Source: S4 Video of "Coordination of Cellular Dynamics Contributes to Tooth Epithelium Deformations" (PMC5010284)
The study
The authors culture molar tooth germs from mouse embryos outside the body, film them over time, track epithelial cells, and map how the tissue grows and deforms. They also ask whether the surrounding mesenchyme plays a part in epithelial shape.

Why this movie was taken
Tooth germs were isolated from embryos and treated with dispase, an enzyme used here to separate the epithelium from the mesenchyme. This movie shows one germ from embryonic day 14.5. The lingual side is on the left. It is a single greyscale panel that looks like transmitted light, with no fluorescent marker evident; the imaging mode, mouse strain, dispase dose and moment of enzyme addition are not stated for this movie. The printed clock runs from 0:00:00.000 to 0:15:58.230, read as about 16 min (hours:minutes:seconds), over 196 frames, so about 5 s apart if evenly spaced. Scale bar 200 µm. The coloured bar is only a time scale.

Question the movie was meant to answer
Does the shape or direction of the tooth epithelium change during dispase treatment, and if so, where and how?

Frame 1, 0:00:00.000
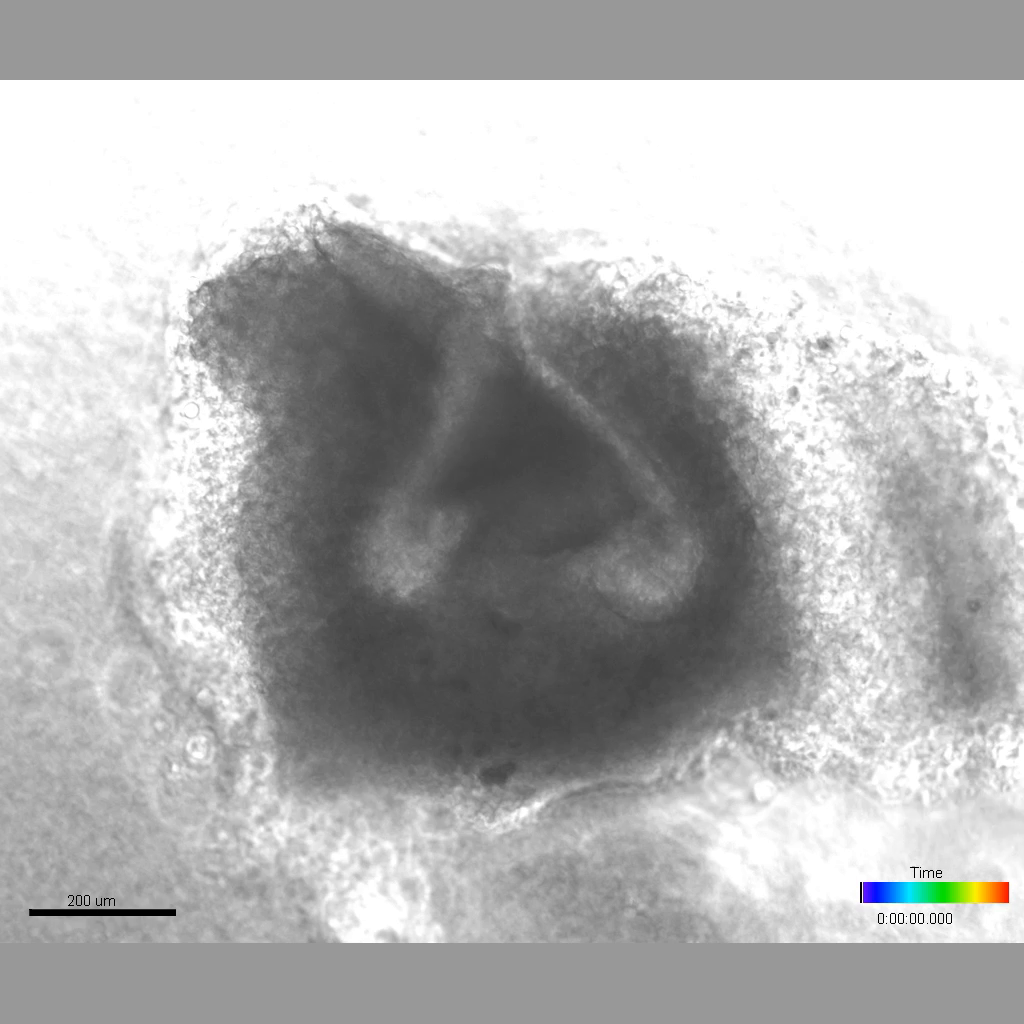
This is a cap-stage molar germ, in which an epithelial bud has grown down from the oral surface and folded around condensed mesenchyme. The epithelium appears to descend through a narrow neck and flare into two paler arms ending in rounded lobes, probably the lingual (left) and buccal (right) cervical loops, roughly 470 µm apart across their outer edges. The dense region between the arms is probably inner epithelium, perhaps including the enamel knot, though without a marker its lower border is uncertain. The mesenchyme lies below as the presumptive dental papilla and around the cap as the follicle.

A basement membrane joins the two tissues and lets them exchange signals and forces. In other work, dispase cleaves its fibronectin and collagen IV, freeing the epithelium largely as a sheet. Releasing that attachment tests whether the mesenchyme holds the epithelium in shape: stored tension or compression should appear as bending, recoil or spreading within minutes, while growth would be too slow to contribute much.

At this point the cap is intact and still embedded, with no clear gap around either loop. The arms already differ, the buccal one being narrower and sharper. Loose, granular cells fringe the outer mesenchyme, but one frame cannot distinguish early digestion from dissection damage.

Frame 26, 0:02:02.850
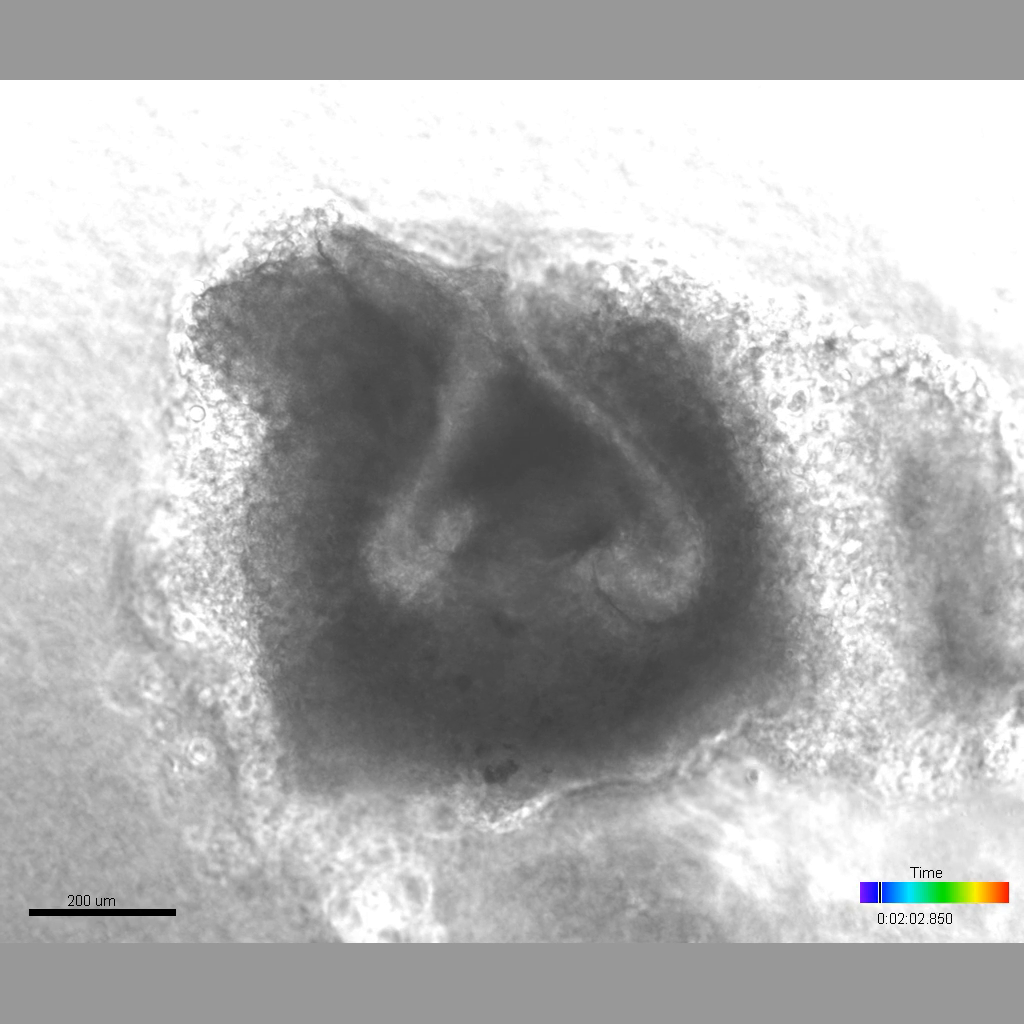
The epithelium is starting to yield slightly while still embedded, mainly along the buccal arm. That arm, nearly straight before, now bows outward by a few micrometres and runs more smoothly into its loop. Both cervical loops shift toward the buccal side by about 5 µm, but specks in the papilla shift by about 4 µm too, so nearly all of this is shared movement and the distance between the loops is unchanged. The lingual loop's inner lobe stands out more clearly as a hook. The change builds gradually, with no sudden snap.

A thin line under the buccal loop has lengthened and sharpened, possibly where dispase is loosening the basement membrane; no open gap is visible. Fine detail sharpens in the papilla and lingual mesenchyme as well, so clearing or flattening of the whole slice, or focus, could also bring out these borders. The small bow may be early release of tension stored in the epithelium, but swelling or squeezing by the mesenchyme could do the same.

Peripheral mesenchymal cells look rounder and more distinct, consistent with matrix digestion from outside. The neck and overall cap form persist, so most of the support still holds.

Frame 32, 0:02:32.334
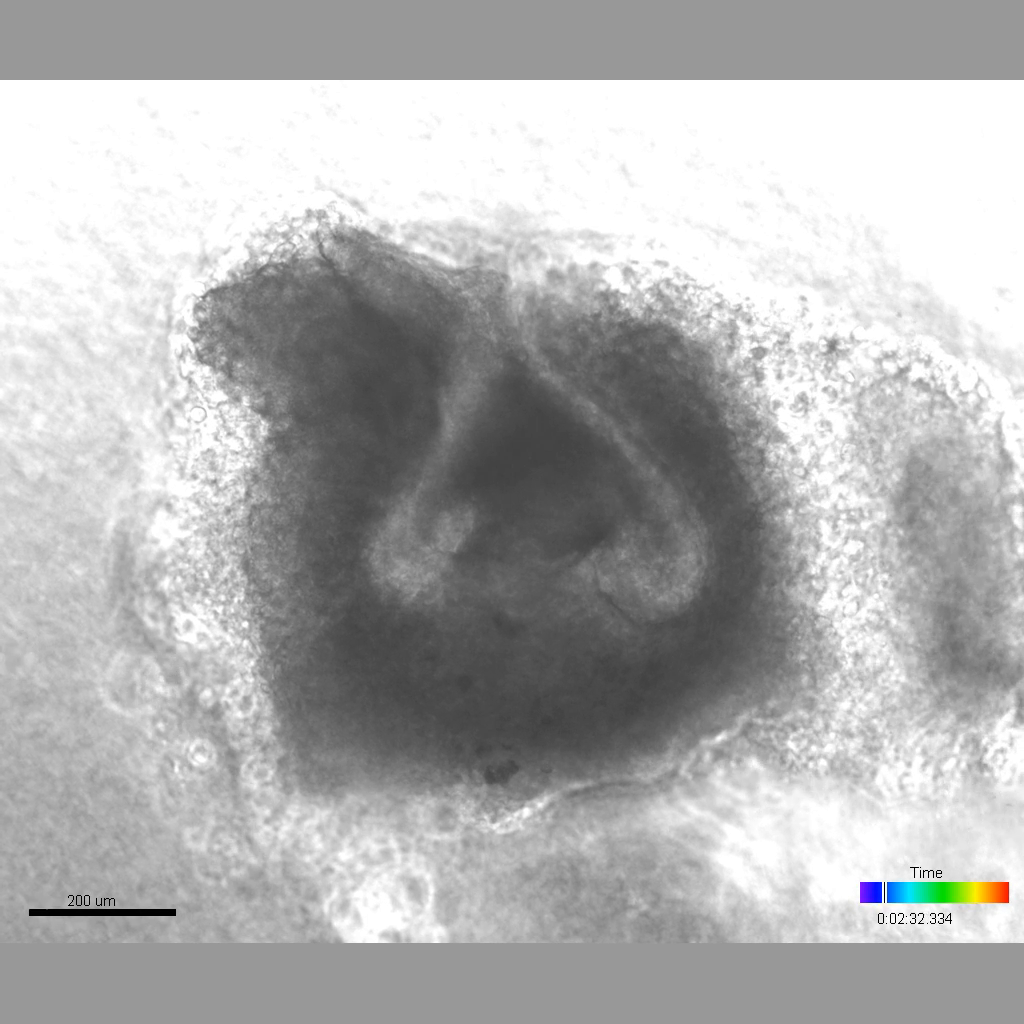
The epithelium keeps its shape almost unchanged over this half minute. Both cervical loops shift toward the buccal side by only about 2 µm, the papilla by about 1 µm, and the distance between the loops stays the same within a micrometre, so neither loop spreads relative to the other. This is slow shared creep or drift at the limit of what can be measured, not recoil.

A faint contour now follows the outer flank of the buccal loop, where the epithelium meets the follicle mesenchyme, while the line beneath the loop is less distinct along its lower edge. Dispase may be weakening the basement membrane around more of the loop, but no fluid-filled gap has opened and a small focus change could also redraw these lines. With so little relative movement, the interval gives no evidence for or against confinement by the surrounding mesenchyme.

The neck, both arms and the compact mesenchyme remain in place, so the two tissues still move together.

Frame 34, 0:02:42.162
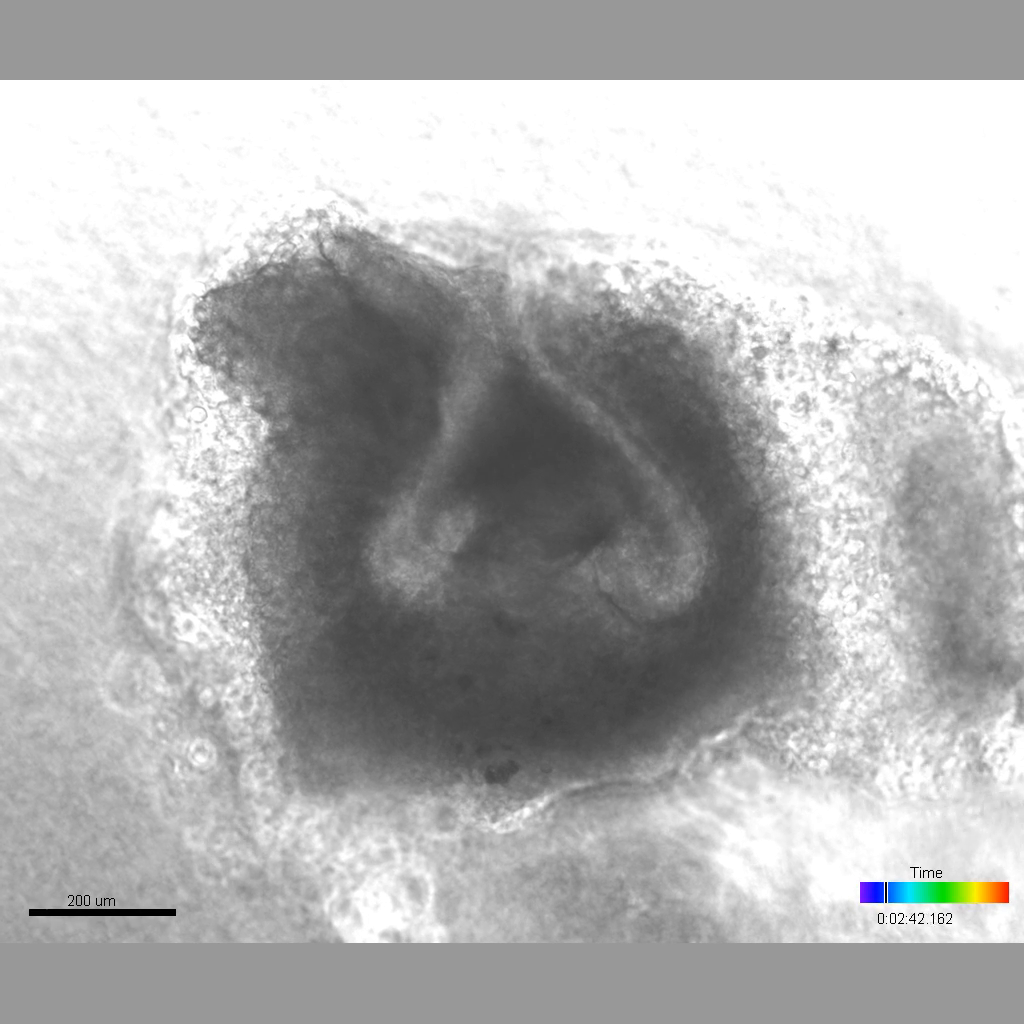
The epithelium did not visibly change shape over these ten seconds. Both cervical loops, the two arms and the neck keep their positions, and the buccal arm keeps its outward bow and hooked loop. The thin line beneath the buccal loop is no longer or wider, so the epithelium and papilla have not visibly separated further there. The peripheral mesenchymal cells also stay where they were, with no new shedding.

The earlier bend therefore holds, without springing back or suddenly accelerating. That fits a slow release in which dispase probably has to work through the basement membrane and surrounding matrix before the epithelium can move further. Ten seconds is too short, however, to distinguish a true pause from creep too slow to measure, and it does not show whether the epithelium's own tension or pressure from the mesenchyme drives the bending.

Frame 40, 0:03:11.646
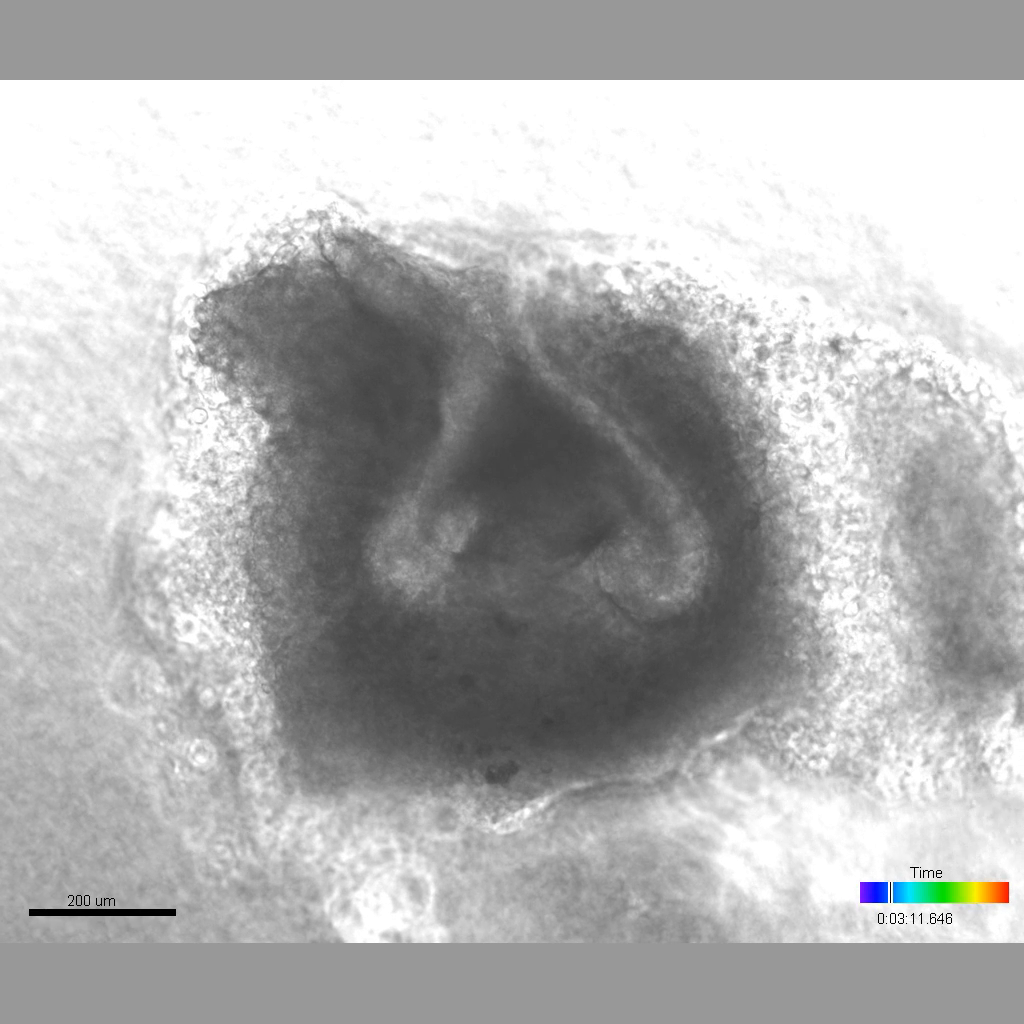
The epithelium goes on creeping too slowly to change its shape measurably. Both cervical loops and the papilla move together by about 1–2 µm toward the buccal side, and the inner and outer faces of the buccal loop keep their distance within about a micrometre, so neither further spreading nor real curling can be claimed.

What changes is the definition of the borders. The line beneath the buccal loop, earlier a fairly straight streak running off into the mesenchyme, now follows the loop's lower curve more closely, which makes its free end look rounder. The lingual loop's inner lobe is also better outlined. This suggests that the line marks the epithelial–mesenchymal border, where dispase is probably weakening the basement membrane, although no open gap has appeared and the whole slice is slowly showing finer detail.

Both arms and the neck stay in place. If digestion has begun along the border, the remaining attachments are still enough to hold the epithelium in its cap shape.

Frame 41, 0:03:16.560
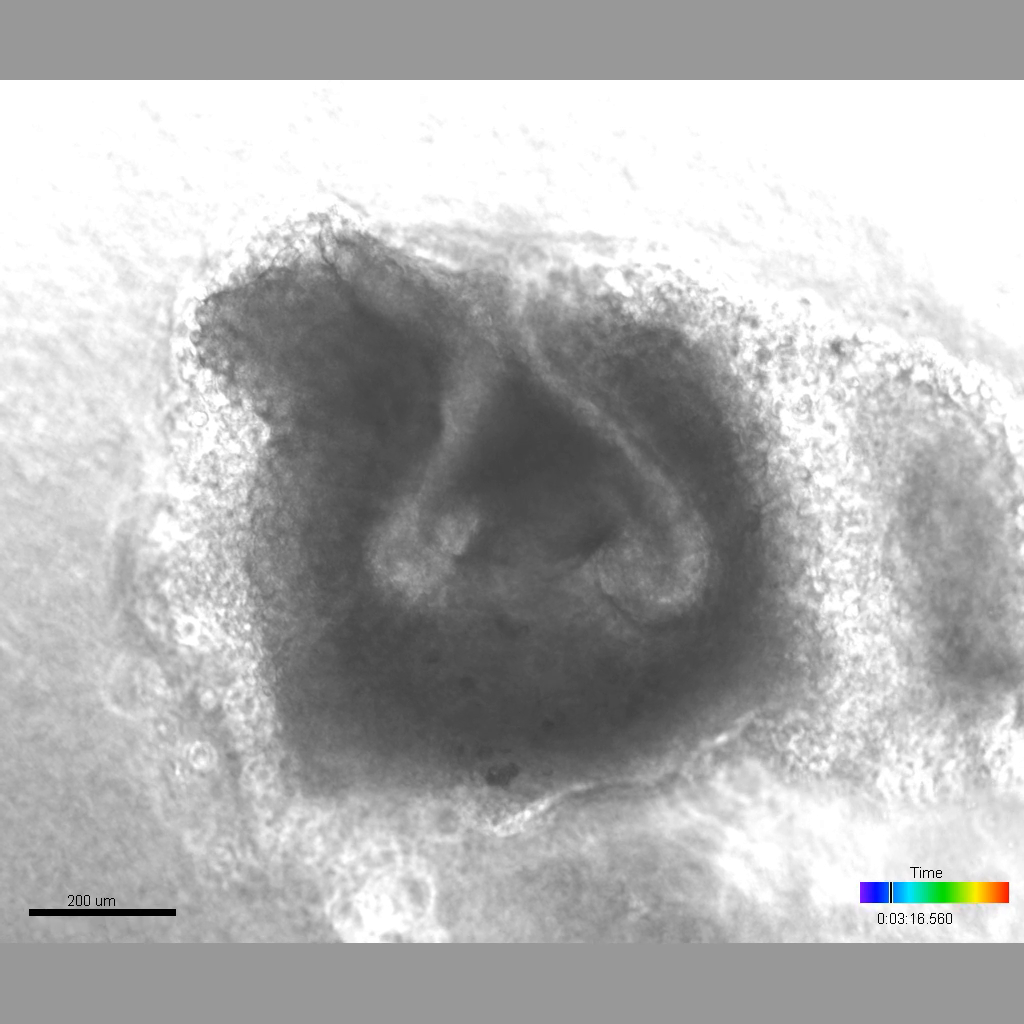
The epithelium did not visibly change shape over these five seconds. The lingual and buccal cervical loops keep their form and spacing, both arms keep their course to the neck, and the line under the buccal loop is no longer or wider, so no gap has opened between epithelium and papilla. The whole field, including loose cells outside the explant, shifts together by about 3 µm, so this is movement of the preparation and not bending of the epithelium.

The cap therefore holds without recoil or sudden release. The attachments that remain, probably basement membrane and surrounding matrix not yet cut by dispase, still seem to carry the load. Five seconds is too short to tell creep from a true pause, or epithelial tension from mesenchymal pressure.

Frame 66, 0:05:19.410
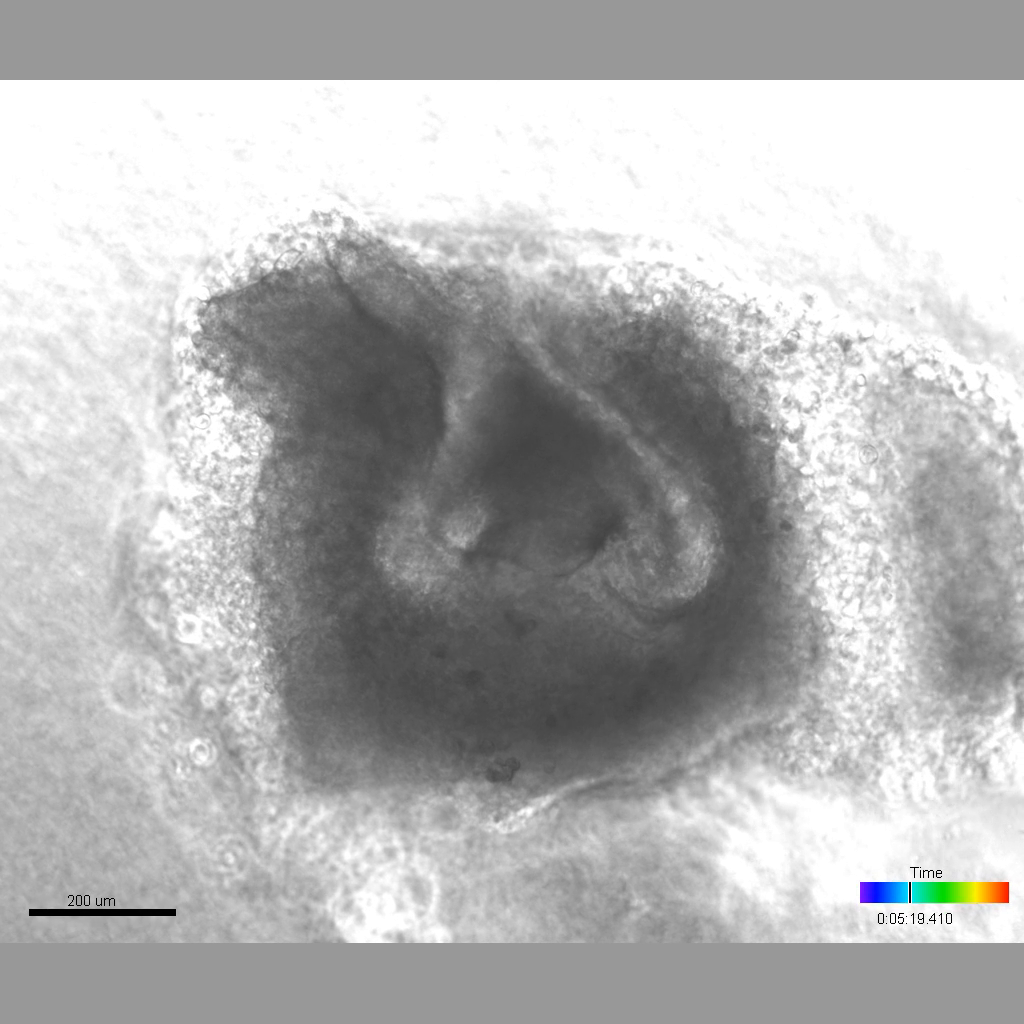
The inner part of the germ is now creeping toward the buccal side, and the epithelial border shows more clearly along much of its length. Both cervical loops move that way by about 8–10 µm, and the buccal loop also rises about 8–10 µm toward the oral side. Specks in the papilla move almost as far, while the lower edge of the explant and the oral end of the epithelium hardly move. This is mostly shear shared by epithelium and papilla; the loops have not spread apart. The buccal arm bows more strongly into its hook.

Nested contours now surround the lower buccal loop, and a sharp line follows the outer side of the lingual arm up to the neck and on along the pale strip running lingually from it, probably dental lamina. Dispase is probably weakening the basement membrane on both sides, though no open gap is visible and focus may sharpen these lines. The upper buccal mesenchyme looks more granular, consistent with matrix loss. The steady movement still suggests creep, and uneven mesenchymal softening could contribute as much as epithelial tension.

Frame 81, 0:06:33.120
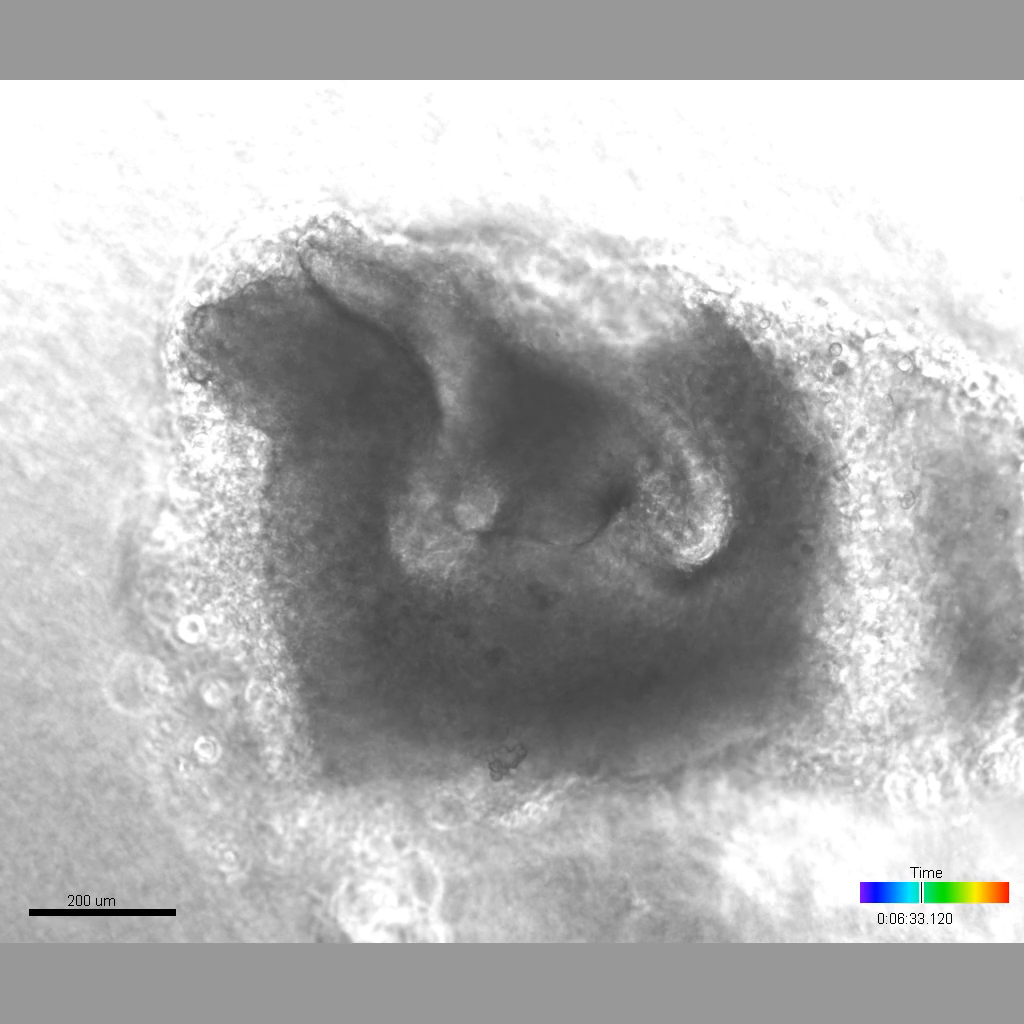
The tooth germ enters a faster phase of release, and the buccal mesenchyme gives way. Creep continues until about 5:55, then within roughly 25 s the tissue beside the neck above the buccal arm turns pale and opens into a notch. The dense buccal mesenchyme swings 60–90 µm outward and sinks about 25–45 µm away from the oral side, while the neck slides about 30 µm lingually. Dispase has probably weakened enough matrix for this tissue to part under stored stress, much as a cut ring springs open. Thinning or tissue leaving the focal plane could exaggerate the notch.

The buccal cervical loop rises about 50–55 µm toward the oral side and the lingual loop about 20 µm. Specks in the papilla rise roughly 30–45 µm, and loops and papilla all shift 20–30 µm buccally, so much of this is shared. The loops have not spread, but the buccal arm is more arched and its tip is crisper above a dark cleft, probably local detachment.

The loop and the outer mesenchyme start to move within about 10 s of each other, in opposite directions. Their timing fits loss of mesenchymal constraint, but does not show which tissue drives the other.

